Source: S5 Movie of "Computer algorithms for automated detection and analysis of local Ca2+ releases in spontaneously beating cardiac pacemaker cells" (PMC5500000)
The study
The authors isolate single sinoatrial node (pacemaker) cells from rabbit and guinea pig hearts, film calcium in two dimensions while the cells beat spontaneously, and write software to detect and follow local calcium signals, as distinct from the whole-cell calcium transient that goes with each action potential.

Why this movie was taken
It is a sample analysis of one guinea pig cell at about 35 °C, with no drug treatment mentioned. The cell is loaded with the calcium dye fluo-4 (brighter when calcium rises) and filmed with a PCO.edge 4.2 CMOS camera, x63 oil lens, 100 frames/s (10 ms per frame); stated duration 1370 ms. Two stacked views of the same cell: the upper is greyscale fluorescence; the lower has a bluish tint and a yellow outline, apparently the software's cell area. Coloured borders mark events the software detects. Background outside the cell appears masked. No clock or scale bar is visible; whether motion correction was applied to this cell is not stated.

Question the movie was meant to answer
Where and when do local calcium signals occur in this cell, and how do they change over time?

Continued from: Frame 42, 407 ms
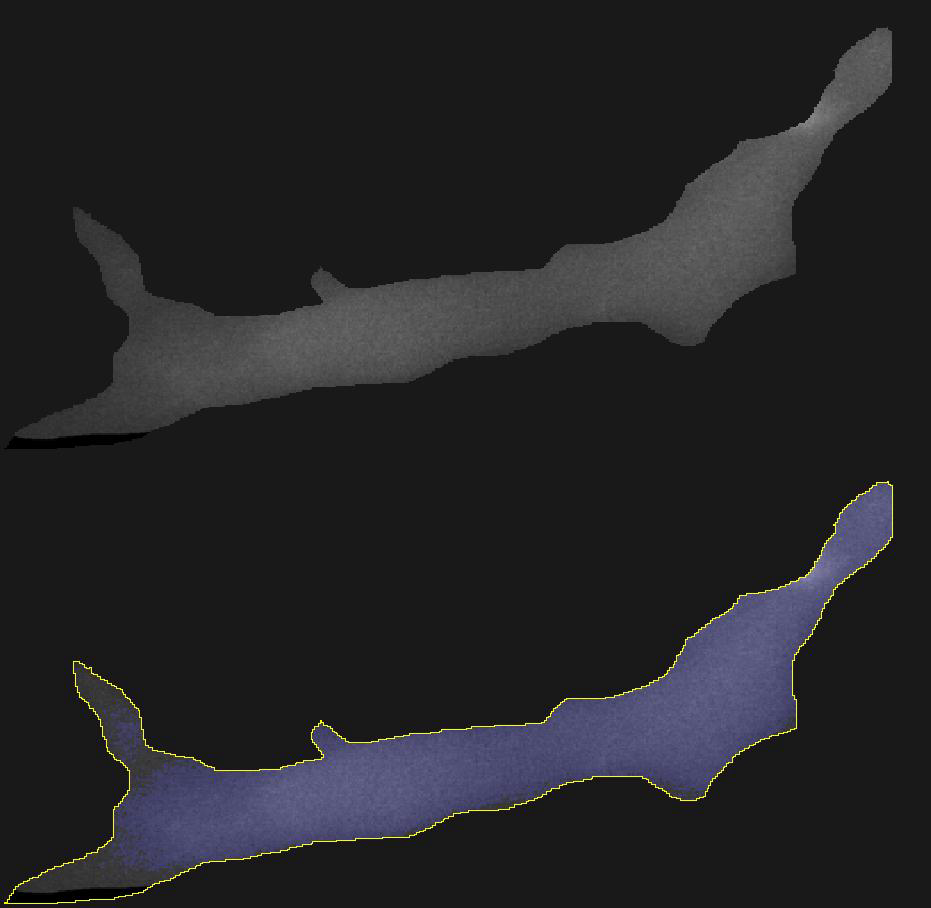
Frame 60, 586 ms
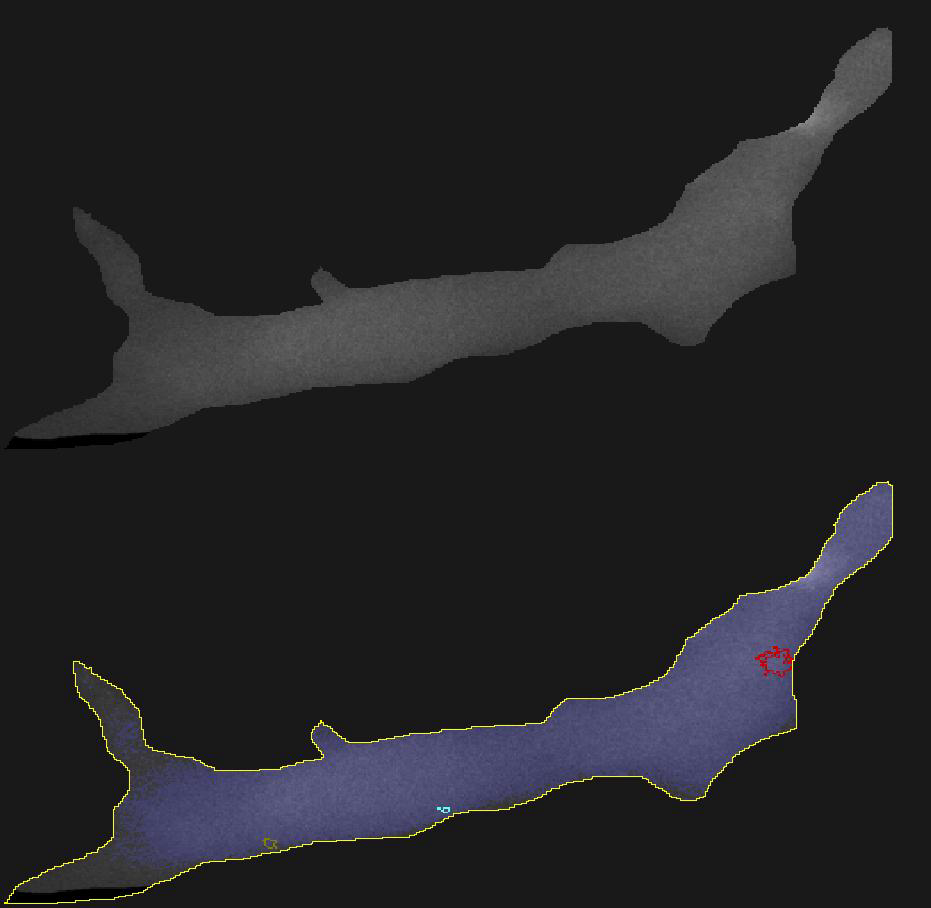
The cell has reached a diastolic calcium level that barely changes, and local release picks up against it. Fluo-4 drifts down by only a few percent through shaft, broad end and processes over these 180 ms, so removal probably now nearly balances entry and leak. More frequent and larger releases are what recovered ryanodine receptors and a refilled store would give.

Brief releases brighten by 5–6% near the junction of shaft and broad end at 437 ms, by the fork and at the upper margin of the shaft at 457 ms, and in the broad end at 486 ms. At 526 ms mid-shaft and the broad end start together, peak at 536 ms with rises of 11–14%, and fade by about 556 ms without spreading. They lie far apart, so their timing is either coincidence or a shared readiness of the store.

A release at the lower margin of the shaft begins at 556 ms, jumps to about 16% above its resting level at 566 ms while widening, then shrinks to a remnant by 586 ms, the time course of a calcium spark. A new release brightens at the far margin of the broad end at 586 ms. The sites stay scattered and none merge, so no coordinated build-up toward a beat is visible yet.

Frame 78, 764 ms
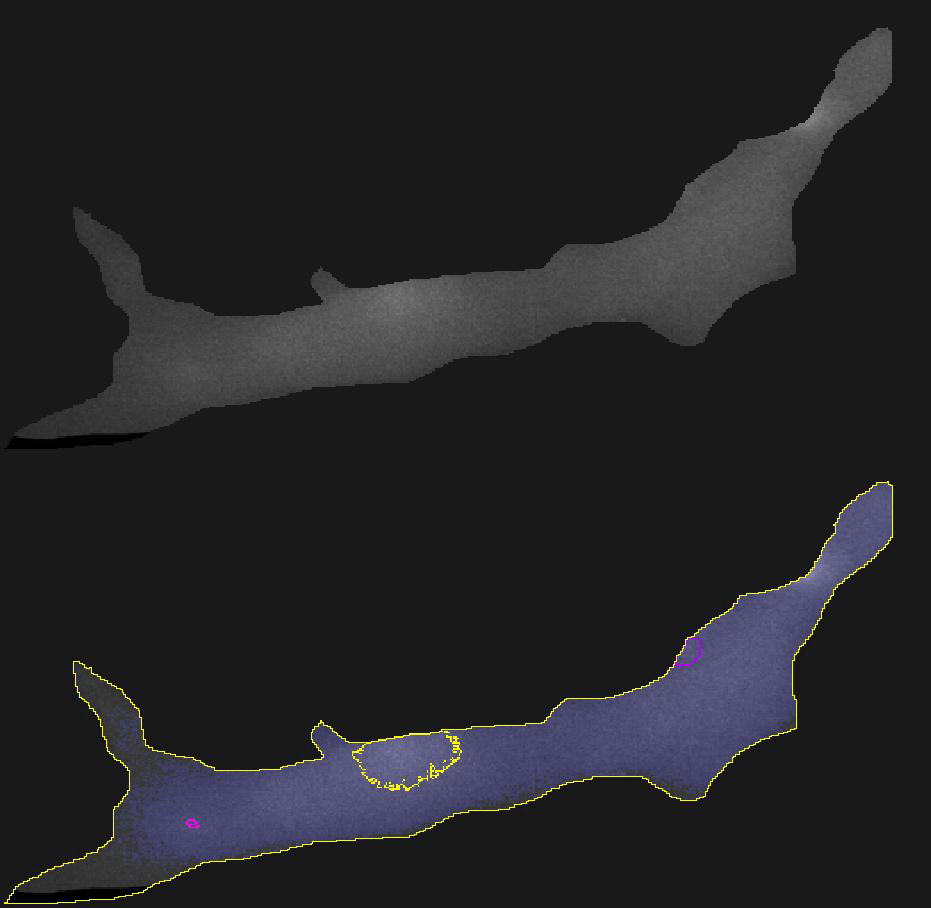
The cell now releases calcium strongly at local sites while the rest of its cytosol stays near diastolic level. The release at the far margin of the broad end peaks near 596 ms and lingers until about 635 ms. A brighter spot then opens at the upper margin of the shaft, on the fork side of the stub: it starts at 635 ms, stands about a quarter above its resting level at 645 ms and fades by 685 ms, the rise and fall expected when ryanodine receptors open, then close as calcium diffuses and is pumped away. Two clear releases follow in the broad end, at its upper margin near the junction, peaking at 705 ms, and in its middle at 725–735 ms.

At 745 ms a much larger area rises beneath the upper margin of the shaft, beyond the stub. It spans nearly its full extent from its first frame, then brightens in place to a peak at 764 ms. Many clusters probably opened within 10 ms, or recruited one another faster than these frames resolve. The first site had already gone quiet, so this is a separate release rather than one travelling wave. Calcium so close to the membrane could drive exchanger current and aid depolarization, but no whole-cell upstroke has begun. Many smaller outlines do not brighten and still look like noise.

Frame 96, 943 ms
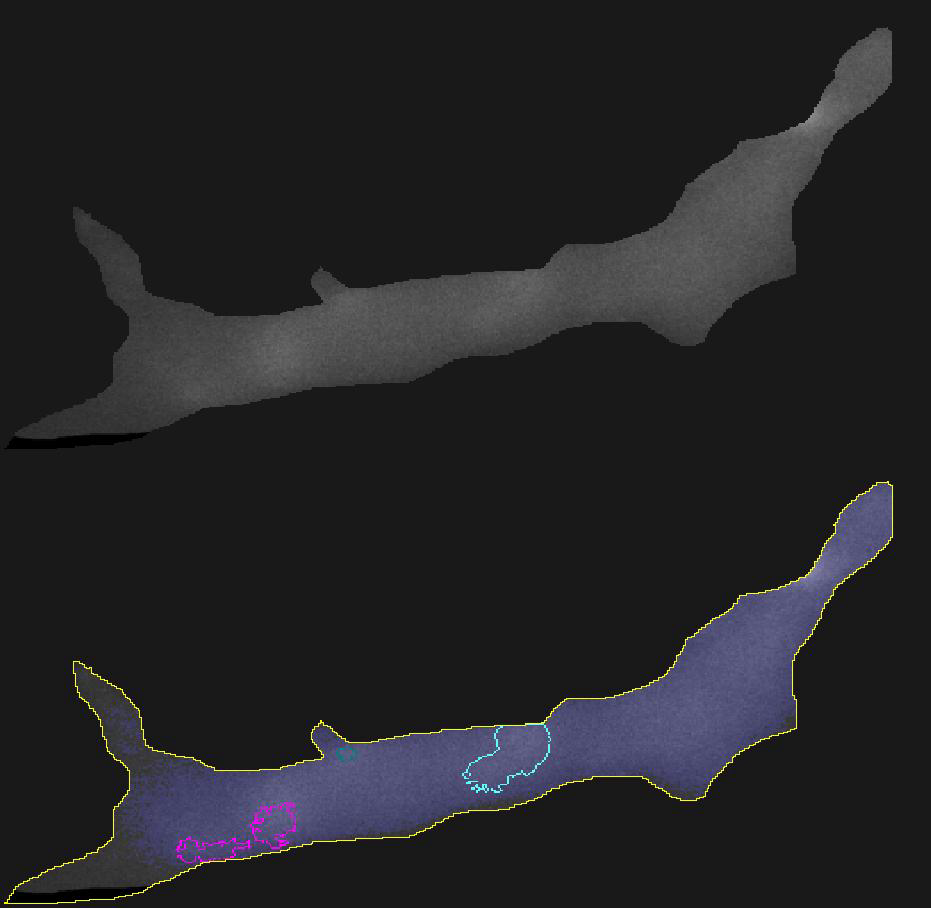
The cell now fires several release sites almost together, the first sign that its ryanodine receptor clusters are becoming coordinated. The broad release beyond the stub shrinks by 794 ms and is gone by 824 ms. Meanwhile a compact but strong release at the upper margin of the broad end grows from 764 ms, peaks at 784 ms about 30% above its resting level and lasts until about 824 ms. Weaker spots follow in the lower lobe and near the fork.

After a silent stretch around 854 ms, a mid-shaft site starts at 884 ms. By 903 ms sites in the shaft near the fork and in the broad end have joined it, too far apart for calcium to have diffused between them. A shared cause is likelier, such as a refilled store or early depolarization opening calcium channels, though coincidence is possible.

In mid-shaft the first site fades from 913 ms as a second, closer to the broad end, opens and peaks at 933 ms; their areas merge, as recruitment of neighbouring clusters would produce. By 943 ms the broad-end release is nearly gone and the paired sites near the fork have joined while fading. Exchanger current from these sites could speed depolarization, but no whole-cell upstroke has followed.

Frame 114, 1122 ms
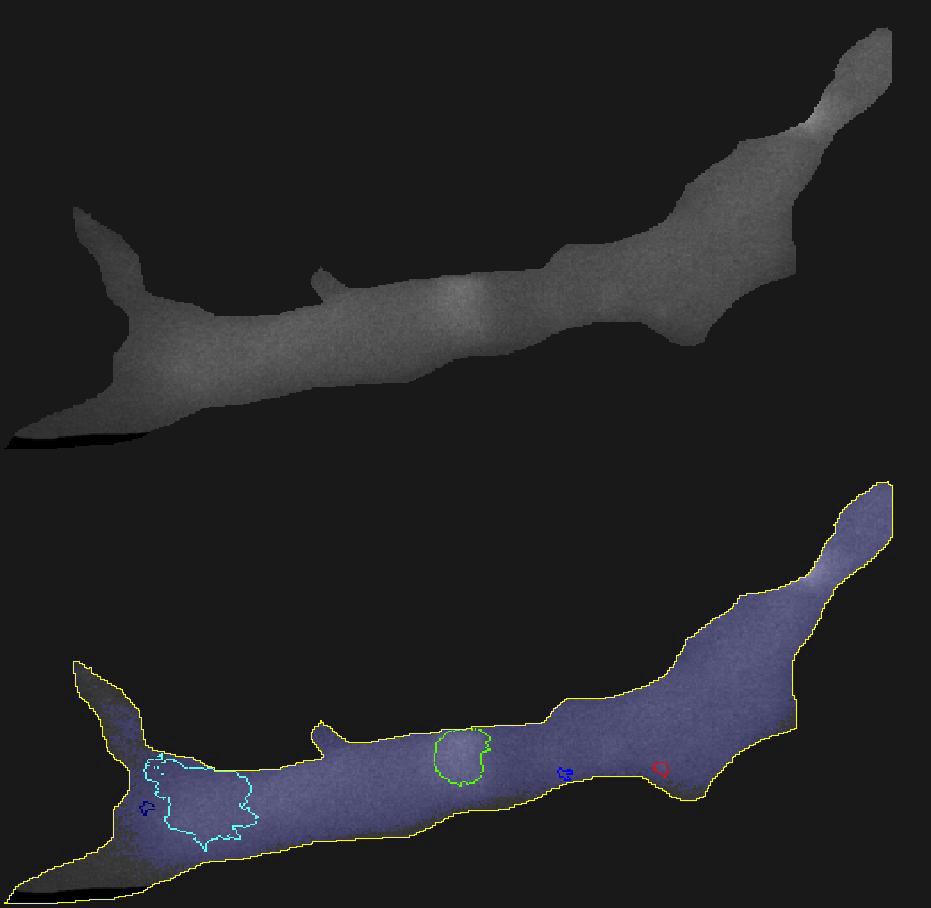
The cell's release sites now fire repeatedly, and some release moves a short way along the membrane, though nothing yet engages the whole cell. The 943 ms releases fade by 1003 ms, so that near-synchrony did not trigger a beat. The upper forked process then fires a clear, brief release of its own, peaking at 993 ms and fading over the next 30 ms.

At 1013 ms a release opens at the upper margin on the fork side of the stub and grows to the strongest so far by 1033–1042 ms, with weaker ones near the fork and in the broad end. It starts within a fraction of a spot's width of the 645 ms site, which suggests a ryanodine receptor cluster that had recovered and reloaded. Its bright core moves along the margin to the stub's base by 1062 ms, then fades, as neighbouring clusters recruiting one another would produce.

Beyond the stub, a second release swells by 1092 ms and edges toward the broad end by 1122 ms. A weaker detection lay between them at 1042–1072 ms, so this need not be one continuous wave. It sits almost where the mid-shaft released at 894–913 ms, so clusters there had probably recovered within about 200 ms. A broad rise near the fork, growing from 1102 ms, adds to the activity.

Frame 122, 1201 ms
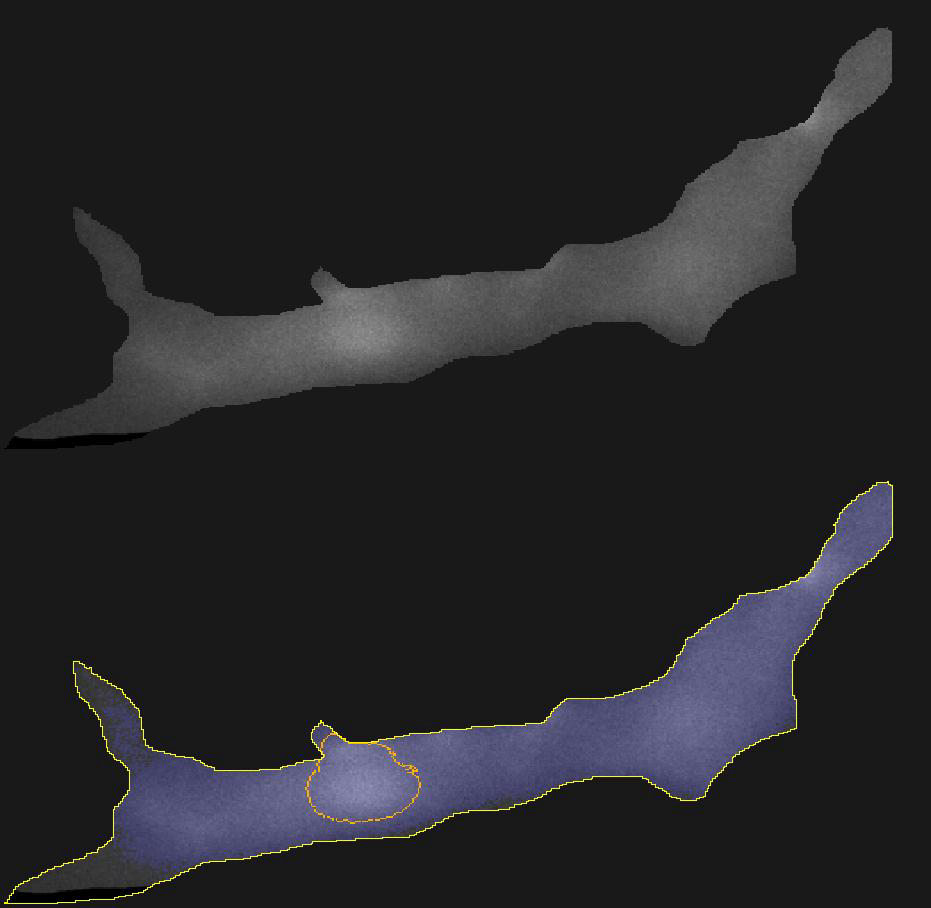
The cell now releases over broad areas of the shaft, and calcium is starting to climb between the sites as well. The release near the fork spreads along the shaft toward the stub to cover about a tenth of the cell's outline by 1142 ms, then breaks into separate foci by 1172 ms. The release beyond the stub creeps further toward the broad end while fading.

At 1162 ms a small release appears at the upper margin just beyond the stub, and by 1172 ms three bright spots line that margin. The one nearest the stub grows: by 1191 ms it fills the stub's base and much of the shaft's width, and it widens again by 1201 ms. Growth this fast exceeds diffusion alone, so calcium is probably recruiting neighbouring ryanodine receptor clusters. It began separately from the release near the fork, so the two probably converge rather than form one wave.

Between 1172 and 1201 ms the lower part of the broad end rises by about 20%, while the part beside the neck barely changes. That makes a broad local release likelier than the start of a transient. Fluo-4 across the cell as a whole also climbs, from about 2% above its mid-diastolic level at 1152 ms to 10% at 1201 ms. Early calcium entry could explain this, and so could the summed spread and blur of many releases.

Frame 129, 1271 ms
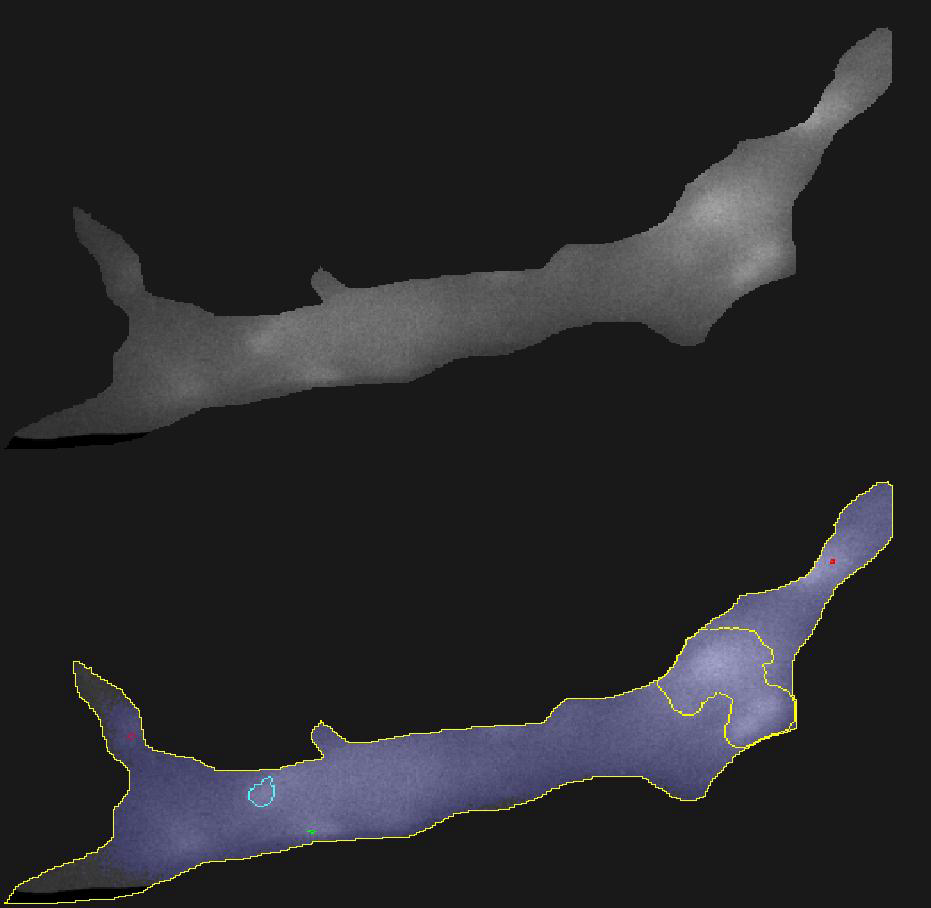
The cell hands its strongest release from one region to another while its overall calcium keeps climbing. The release at the stub's base widens along the shaft until about 1231 ms, resolving into two cores, then breaks up and is no longer outlined by 1271 ms, leaving a diffuse raised area as calcium spreads and is removed. The lower part of the broad end peaks near 1221 ms and fades.

Between 1231 and 1251 ms a broad release appears nearer the neck side of the broad end. It resolves into two bright foci, one at the far margin and one nearer the upper margin that is brightest by 1271 ms. One border encloses both, but they probably reflect separate groups of ryanodine receptor clusters firing nearly together. The shaft near the junction stays dimmer than either side, so a travelling wave is unlikely.

Smaller spots also brighten in the shaft near the fork and at its lower margin. Even the cytosol outside the outlines rises slowly: the cell as a whole goes from about 10% to 17% above its mid-diastolic level. Releases this large probably drive substantial exchanger current, and late-diastolic calcium entry may add to the climb, but the steep upstroke of a beat has not come.

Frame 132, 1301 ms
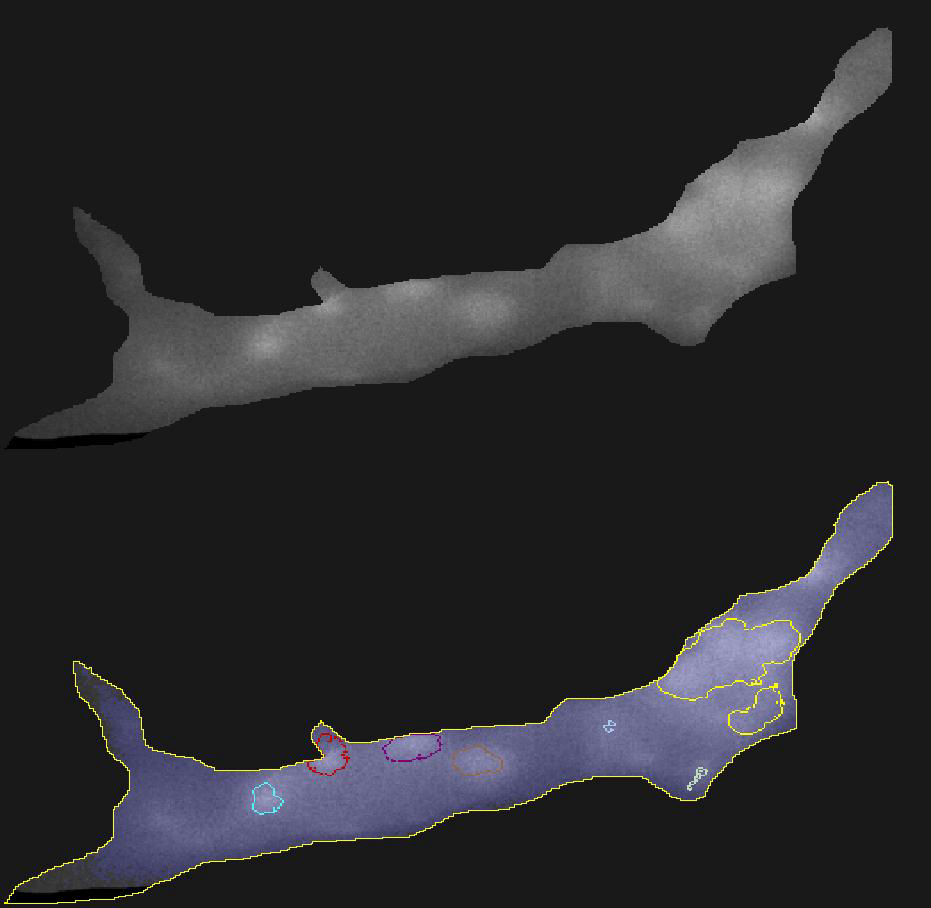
The cell now recruits separate release sites along its length almost together, its most widespread activity so far. At 1281 ms small releases start in mid-shaft and at the upper margin beyond the stub; they brighten and widen by 1301 ms, when the stub's base joins them. A site in the shaft near the fork strengthens throughout. Release at the stub's base had peaked about 100 ms earlier, so some of its ryanodine receptor clusters have either recovered quickly or were not used then.

In the broad end, the release extends across toward the far margin while the original far-margin focus fades and separates by 1291 ms, supporting two groups of clusters.

By 1301 ms the once-dim junction with the shaft and the lower lobe of the broad end also rise, and the cytosol between sites climbs with them, to about 25% above its mid-diastolic level. Since sites far apart start within 20 ms on a rising background, a shared trigger such as depolarization opening calcium channels is plausible, with local recruitment adding to it. In models of pacemaker cells, exchanger current, depolarization and L-type entry reinforce one another in just this phase, called ignition (PMC11592670). The rise remains patchy and gradual, so this is still not a whole-cell transient.

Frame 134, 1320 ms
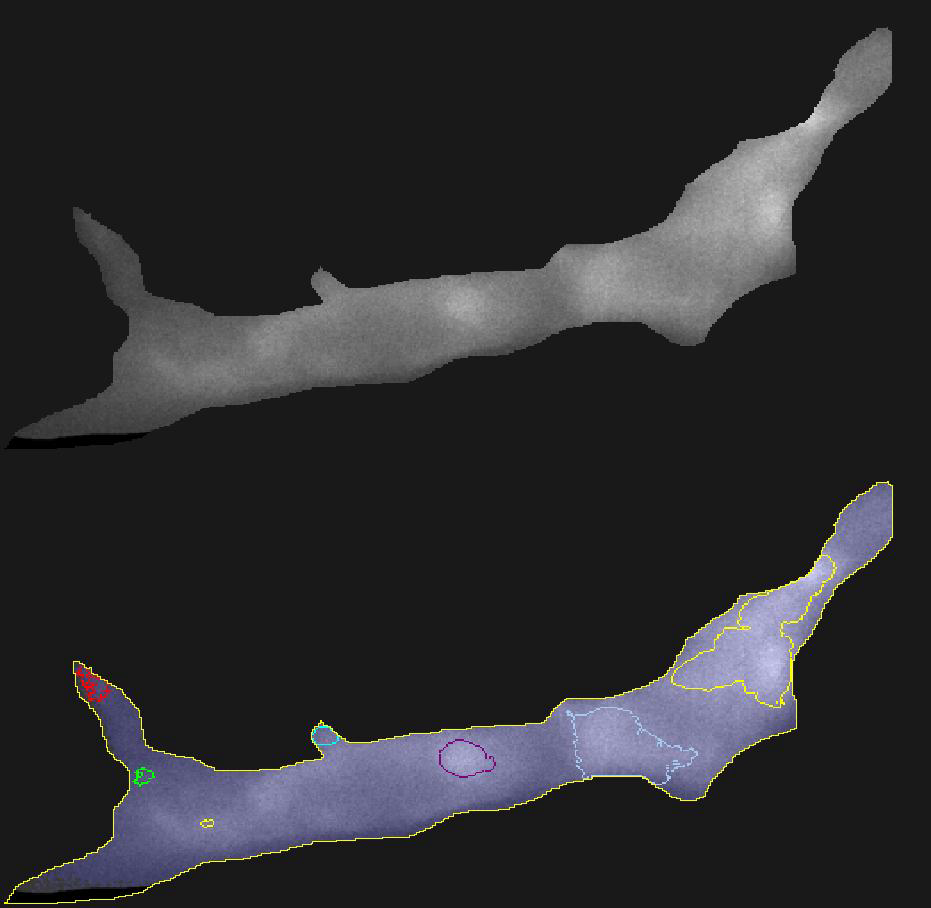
The cell shifts its strongest calcium release toward the broad end and neck, where separate sites are now growing together. The faint rise at the junction with the shaft proves to be a real release: a speck at 1301 ms becomes a compact patch at 1310 ms and spans the cell's full width by 1320 ms, reaching toward the lower lobe. Growth this fast probably needs ryanodine receptor clusters recruiting their neighbours. In the broad end, release extends toward the neck, takes in a small detection that began there at 1310 ms, and brightens to a new focus at the far margin.

In the shaft, the two sites beyond the stub join at 1310 ms, then contract to one bright mid-shaft spot. Those near the fork and at the stub's base hold their level but stand out less, because the cytosol around them is catching up. A dim band still separates mid-shaft from the junction, so no wave has crossed between them.

The climb is now quickening everywhere: the cell as a whole goes from about 25% to 42% above its mid-diastolic level in 20 ms, and even the terminal and forked processes rise. This may be the foot of the next transient, with overlapping local releases still dominating the pattern.

